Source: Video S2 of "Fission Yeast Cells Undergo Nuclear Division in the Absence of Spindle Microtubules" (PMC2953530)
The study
The authors depolymerise microtubules in Schizosaccharomyces pombe with the drug carbendazim (MBC) and ask how cells behave when they enter mitosis, which in this yeast takes place inside an intact nuclear envelope.

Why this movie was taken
It is the drug-treated counterpart of a DMSO control movie. Cells are cdc11-119 (temperature-sensitive; no septation or cytokinesis at 36.5°C), grown at 25°C, then held 3 h at 36.5°C in 50 µg/ml MBC and filmed live at 36°C in minimal medium with MBC. Cut11-GFP marks the nuclear envelope and also accumulates on spindle pole bodies from early mitosis to the metaphase-anaphase transition; Atb2-GFP marks alpha-tubulin. Both are GFP, so they share one greyscale channel. Single panel, Deltavision microscope, one frame every 30 s for 40 min; the printed clock starts at 0. The file repeats frames (about 81 distinct of 486). Scale bar 15 (unit not printed, presumably µm).

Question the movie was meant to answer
What happens over time to the nucleus, its envelope and the GFP signal in a cell treated with MBC?

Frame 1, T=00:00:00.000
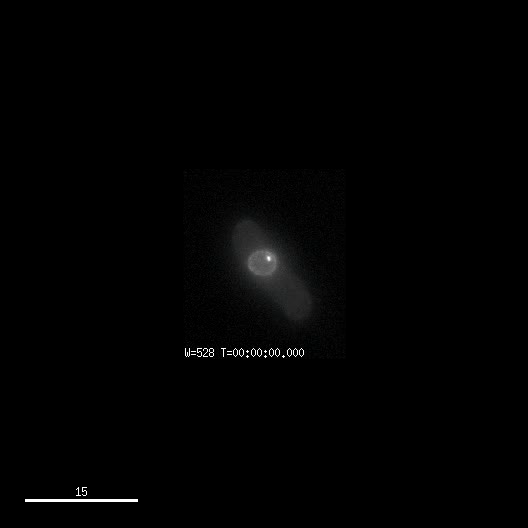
This fission yeast cell is about to attempt mitosis without a working spindle. *S. pombe* divides its chromosomes inside an intact nuclear envelope: the duplicated spindle pole bodies (SPBs) are inserted into the envelope, microtubules growing between them push them apart, and the elongating anaphase spindle normally stretches the nucleus until it splits into two daughters. Cut11, a nuclear pore and SPB-anchoring protein, outlines the envelope and concentrates at SPBs from early mitosis until anaphase begins, so it serves as both membrane marker and rough mitotic clock. MBC removes the microtubules, and cdc11-119 blocks septation, so the experiment asks what the nucleus and its envelope do when spindle force is missing and no septum can cut through them.

At present the nucleus is a single, nearly round body about 4 µm across in a cell roughly 15 µm long, with a continuous Cut11 rim. One intense, slightly elongated focus lies at the nucleus, probably on the envelope seen in projection. It suggests early mitosis, with Cut11 loaded onto SPBs that have not visibly separated, although a stub of residual tubulin could contribute because both proteins carry GFP. The cell shows no spindle bar and no cytoplasmic microtubule bundles, as expected if MBC is working.

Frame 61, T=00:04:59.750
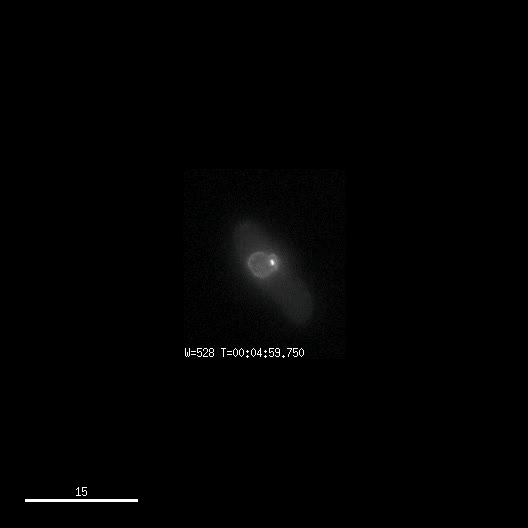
The nuclear envelope is losing its round shape beside the SPBs, even though no spindle has elongated to push it. The Cut11 focus shifts to the nuclear margin by about 3 min, a small bulge appears there by 4 min, and by 5 min it is a distinct Cut11-rimmed lobe, 1-2 µm across, set off by a notch. The lobe's rim appears to join the main envelope, so this looks like local outpocketing of intact membrane.

The focus stays under about 1 µm long, so the SPBs have not visibly separated, and its persistence suggests that anaphase has not begun. It sits at the base of the lobe, roughly crosswise to the bulge, rather than as a rod reaching its tip; that argues against simple spindle pushing, though short residual microtubules cannot be excluded. In closed mitosis the envelope normally gains area, so surplus membrane is probably collecting here, perhaps shaped by SPB-linked chromatin. Nuclear rotation could also have brought the bulge into profile.

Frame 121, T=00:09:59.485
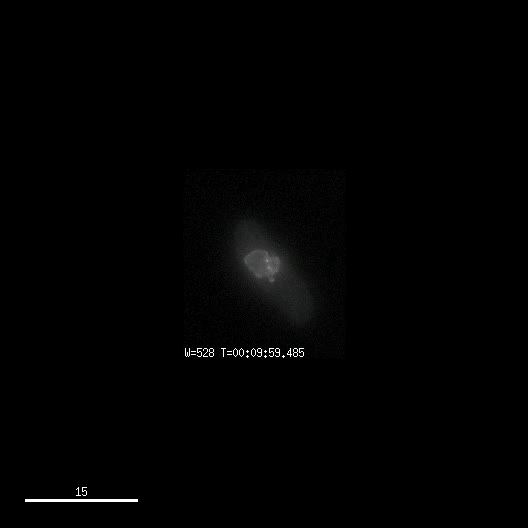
The cell is probably leaving early mitosis without a working spindle, as Cut11 disperses from the SPBs while the envelope deforms further. The single focus resolves into two by about 6.5-7.5 min, most simply the two SPBs, and by 10 min their signal has fallen to about a quarter of its 5-min level. The Cut11 rim hardly changes over the same time, so bleaching alone does not explain the loss. Cut11 release would normally mark anaphase (a review places it at mid-anaphase, PMC5981266), although fading residual tubulin or a focus shift could contribute.

The two foci also drift apart, slowly, from about 0.6 µm at 7.5 min to about 1 µm at 10 min, with no spindle bar between them. The SPBs can therefore apparently separate a little without a visible spindle, perhaps carried by the deforming envelope; very short microtubules cannot be excluded. The nucleus first becomes a smooth ovoid, then by 9 min is indented again beside the foci, leaving a lobe about 2 µm wide. By 10 min a bleb under 1 µm appears near the lobe's base, its connection unresolved. Excess envelope membrane is a plausible cause. The lobe has not visibly separated, and chromosome segregation cannot be judged because chromatin is unlabelled.

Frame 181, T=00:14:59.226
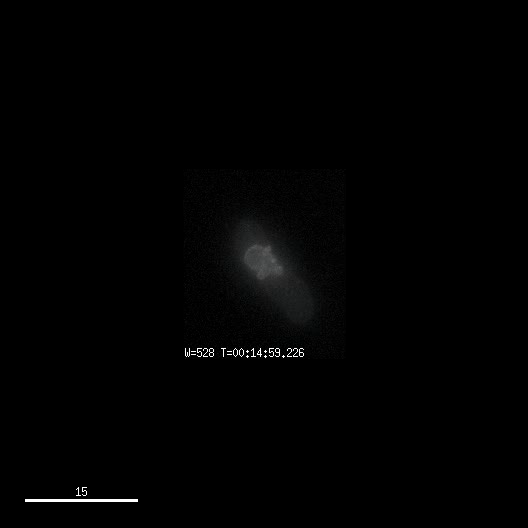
The nucleus has moved from one large outpocketing to several small, changeable ones, all without a visible spindle. The bleb at the lobe's base is gone by 10.5 min, and another of similar size stands on the opposite flank. That fits a labile membrane extension better than a stable fragment, though rotation or focus could hide it. The large lobe briefly rounds up at about 11.5 min, then breaks into smaller bulges from 12.5 min. By 15 min a rounded main body nearly 4 µm across carries three protrusions of roughly 1 µm, with no clear separation from it.

The paired foci remain close together, then fade until only one weak spot is discernible, which supports Cut11 release and progress beyond metaphase. The rim also dims, so bleaching probably contributes.

The envelope is probably still gaining or redistributing membrane that an anaphase spindle would normally draw into an elongated nucleus. Chromatin attachments or actin-based forces could decide where it bulges; neither is labelled.

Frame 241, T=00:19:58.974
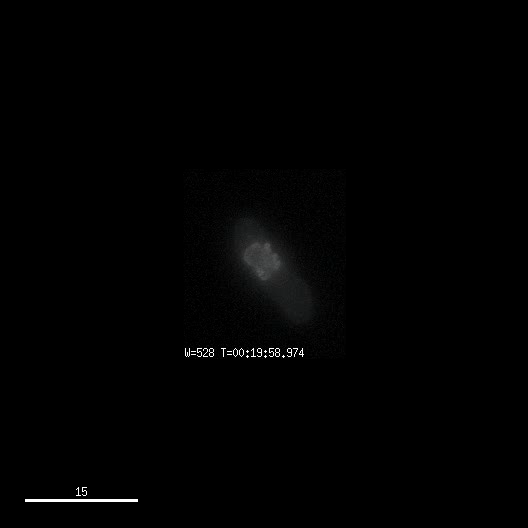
The nucleus is still remodelling its surface and remains one connected body. Three protruding regions persist in roughly the same places while their outlines change within a minute or so. The bulge facing the longer side of the cell draws in from about 17.5 min and spreads into a scalloped flank. The protrusion on the opposite flank narrows to a small bright-tipped bleb at 19 min, then broadens. The third becomes a rounder knob with a narrower base. None visibly detaches.

Recurring sites suggest that something local, perhaps attached chromatin, holds parts of the envelope while loose membrane between them refolds; rotation could mimic some of this. One bright spot is more than a flicker: it stays at the base of the bulge facing the longer side until about 18 min. It could be a fading SPB or a stable fold of Cut11-rich membrane; the other bright patches come and go and are probably overlapping membrane.

By 20 min no SPB focus stands out, consistent with Cut11 release after metaphase. The nucleus now covers roughly 45% more area in projection than at the start, which fits envelope growth: in other S. pombe cells the nuclear surface gains about a third during mitosis (PMC4728079), although a projected, blurred outline is not a direct measure of membrane. No spindle appears, and mitotic exit is not reported directly.

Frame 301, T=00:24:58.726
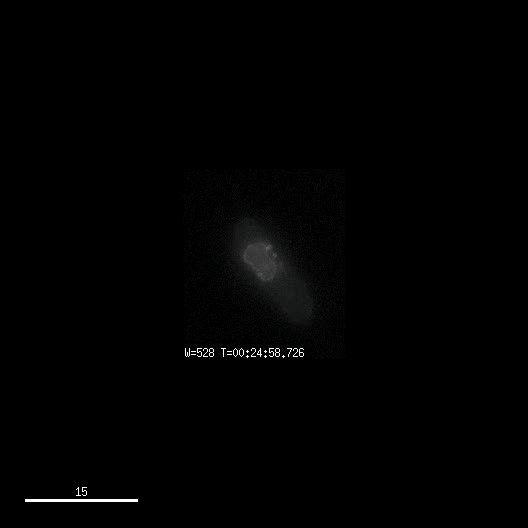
The nucleus is sorting its irregular surface into two larger compartments plus small blebs, still with no visible spindle. A rounded main body nearly 4 µm across now joins a smoother lobe about 2.5 µm wide through a broad waist. This two-part shape could precede spindle-independent splitting, although the waist has not closed.

The scalloped flank first sends out a slender, bright-tipped protrusion by 21.5 min. It shortens by 23 min and is hard to see by 24 min, having retracted or left focus. A Cut11-bright bleb persists in the notch on the opposite flank, while two under 1 µm stand along the first. The outer one looks separated from the rim, but an unresolved membrane neck could still connect it.

Surplus membrane is probably being drawn into the lobe and blebs. What shapes the waist is unclear: unlabelled chromatin separating into two masses, or forces from actin, are possible. Without microtubules or a septum, neither spindle pushing nor cutting explains it.

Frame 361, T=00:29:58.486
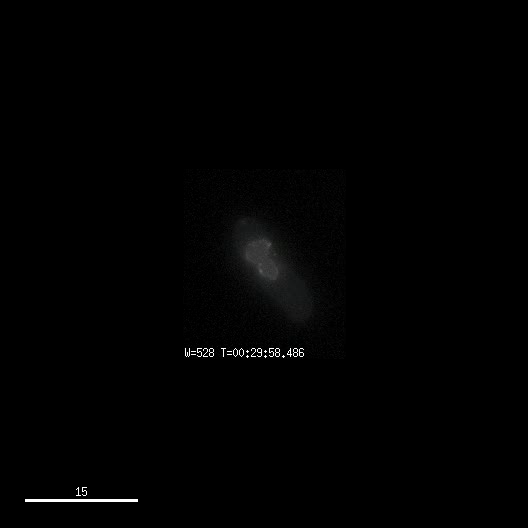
The nucleus is consolidating into two unequal, connected compartments, and the waist between them is tightening, still without a spindle. By 26.5 min the smaller lobe is set off by notches on both flanks. From then on, Cut11-bright spots lie at or across the waist, as if envelope were folding inward there. They do not clear: at 29.5 min two remain along one side of the waist, about 1 µm apart, while the middle of the junction looks open. The spots are therefore probably folds or overlapping membrane, not a completed partition, although SPBs or residual tubulin cannot be excluded. The nucleus is now a figure-eight about 6 µm long, its waist narrowed from roughly 2.5 to 2 µm.

The outer bleb fades to a speck and the inner one flattens into a pointed, still bright corner of the main body. Blebs may be reabsorbed into the envelope, though loss of focus could also hide them.

This strengthens the case for spindle-independent splitting. Chromatin separating into two masses, with surplus membrane settling around each, is one possible cause, but chromatin is unlabelled and fission has not occurred.

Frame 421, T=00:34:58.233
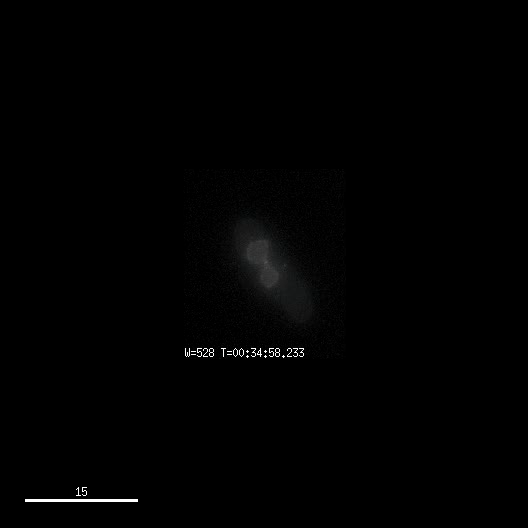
The nucleus is now close to dividing in two without a visible spindle. The waist tightens by about 31.5 min. By 33-34 min the two bodies round up and move apart, joined only by a narrow zone with Cut11-bright spots. At 35 min their centres are about 3.5 µm apart, up from under 3 µm, and a thin bridge, roughly 0.5-1 µm wide, remains. This bears out the splitting suggested earlier, but the bridge means fission is not yet proven.

No tubulin rod spans the gap, and the bright spots stay at the neck, so they are probably crowded or folded envelope, although residual tubulin or SPBs cannot be excluded. Surplus membrane would let each body round up separately, and the narrow neck could then be severed by membrane remodelling. The bodies are unequal, about 3 and 2.5 µm across, so without a spindle chromosomes may also be shared unevenly; unlabelled chromatin leaves that open. A small speck lies in the cytoplasm beside the neck, possibly a detached envelope fragment.

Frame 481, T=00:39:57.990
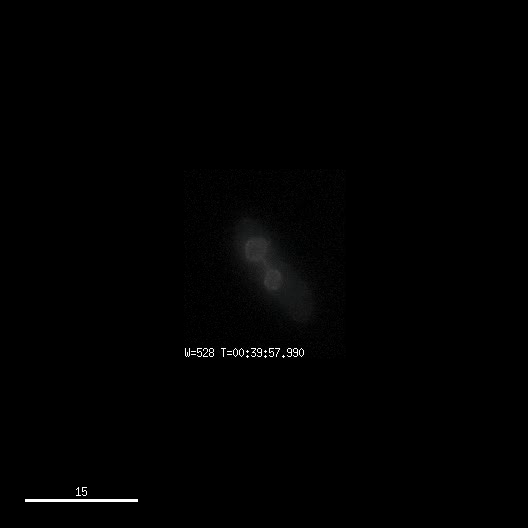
The nucleus has become two separate rounded bodies, or very nearly so, without a visible spindle. The gap between them opens mostly from about 37.5 min, and by 40 min their centres are a little over 4 µm apart, up from about 3.5 µm. That is only about 0.15 µm/min; in the study's DMSO control, daughter nuclei on an elongating spindle part at roughly 0.7 µm/min.

The neck dims as it lengthens, but Cut11-bright material is not simply lost: a spot sits at the larger body's neck-facing edge at 38 min, and one shows in the gap again at 39.5 min. At 40 min only a faint strand just over 1 µm long is discernible. This fits crowded Cut11-containing envelope being drawn out or retracted into the bodies. The strand is probably a thinning membrane tether, although residual tubulin could look similar, so complete severing is not proven. In normal S. pombe anaphase, pore complexes in the bridge are dismantled and the envelope opens locally there (PMC11148042); a similar step could finish this split, but nothing here reports it.

Each body keeps its own Cut11 rim, and the smaller is now slightly oval, so there is no gross breakdown, though Cut11 would not reveal a small leak. With no spindle bar and septation blocked, envelope remodelling is the best candidate, but whether unlabelled chromatin or actin separates the bodies, and whether each received a full chromosome set, remains unknown.

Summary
Fission yeast normally splits its nucleus inside a largely intact envelope, using a spindle that elongates between the SPBs. Here MBC removes visible microtubules and cdc11-119 blocks septation. At 0 min the nucleus is round, with one bright focus, probably Cut11 on unseparated SPBs. By 5 min, while the focus is still bright, the envelope pushes out a lobe beside it. The focus resolves into two by about 7 min, and these drift from 0.6 to about 1 µm apart by 10 min. Both fade strongly by 10 min and almost vanish by 15-20 min, consistent with Cut11 release in anaphase, although bleaching contributes. Several labile lobes and blebs come and go from 10 to 20 min, while the nucleus spreads to roughly 45% more projected area. From about 25 min the nucleus resolves into two unequal compartments. Their waist tightens from 26 to 35 min, and by 40 min two rimmed bodies lie a little over 4 µm apart, joined at most by a faint strand. No spindle appears. Surplus envelope membrane probably permits these changes; what pulls the bodies apart is unknown.

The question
The nucleus becomes lobed, then constricts and divides, or nearly divides, into two unequal bodies without a visible spindle. Its envelope stays as a Cut11 rim throughout, so gross breakdown is not seen. The SPB signal splits, then fades, while the rim dims more slowly. The DMSO control, with the same labels, shows a clear spindle bar that stretches its nucleus into a dumbbell, so the missing bar here is meaningful. The movie answers the descriptive question clearly for this one cell: 0 min shows the round nucleus, 10 and 20 min the lobing, 30 min the waist, and 35-40 min the separation. It answers only partly whether fission is complete, because of the faint strand at 40 min. It does not show mechanism, chromosome segregation or mitotic exit, and shared GFP leaves very short microtubules possible. A companion movie of an MBC-treated nda3 tubulin mutant also shows a nucleus pinching into two unequal bodies, so this cell is not unique.

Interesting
1. The envelope deforms beside the SPBs before their Cut11 signal falls (3-5 min), and the SPBs then part slightly without a visible spindle. Membrane remodelling may therefore start before anaphase, perhaps where chromatin is tethered. The order is fairly clear, the cause a guess. In the study's Sad1/Ndc80 movie under MBC, SPBs and kinetochores move apart together, so chromatin attached to SPBs could be carried into each body. Test it in one cell with labelled chromatin, a separate SPB marker and a metaphase arrest.

2. The lobes start at varied sites, but the final bodies separate roughly along the cell's long axis, at only about 0.15 µm/min, against about 0.7 µm/min in the DMSO control. Actin-dependent forces, or simply confinement by the narrow cell, could orient the split. I am confident of the geometry but not the cause. The study's latrunculin A plus MBC movie shows one already lobed nucleus that stays single, but its mitotic stage is not evident, so it does not settle the point. Test it by following cells from SPB separation in latrunculin A, and in rounded cells.

3. Bright spots line the waist from about 26.5 min, sit at the neck from about 31.5 min, and one still shows in the gap at 39.5 min. They could be crowded nuclear pores or folded membrane that is cleared as the tether thins; normal anaphase bridges dismantle their pores before the envelope opens locally (PMC11148042). Residual tubulin is a weaker alternative. My confidence is low. Test it with differently coloured tubulin, a second nucleoporin and electron tomography, and use a nuclear-import reporter to check for leakage.

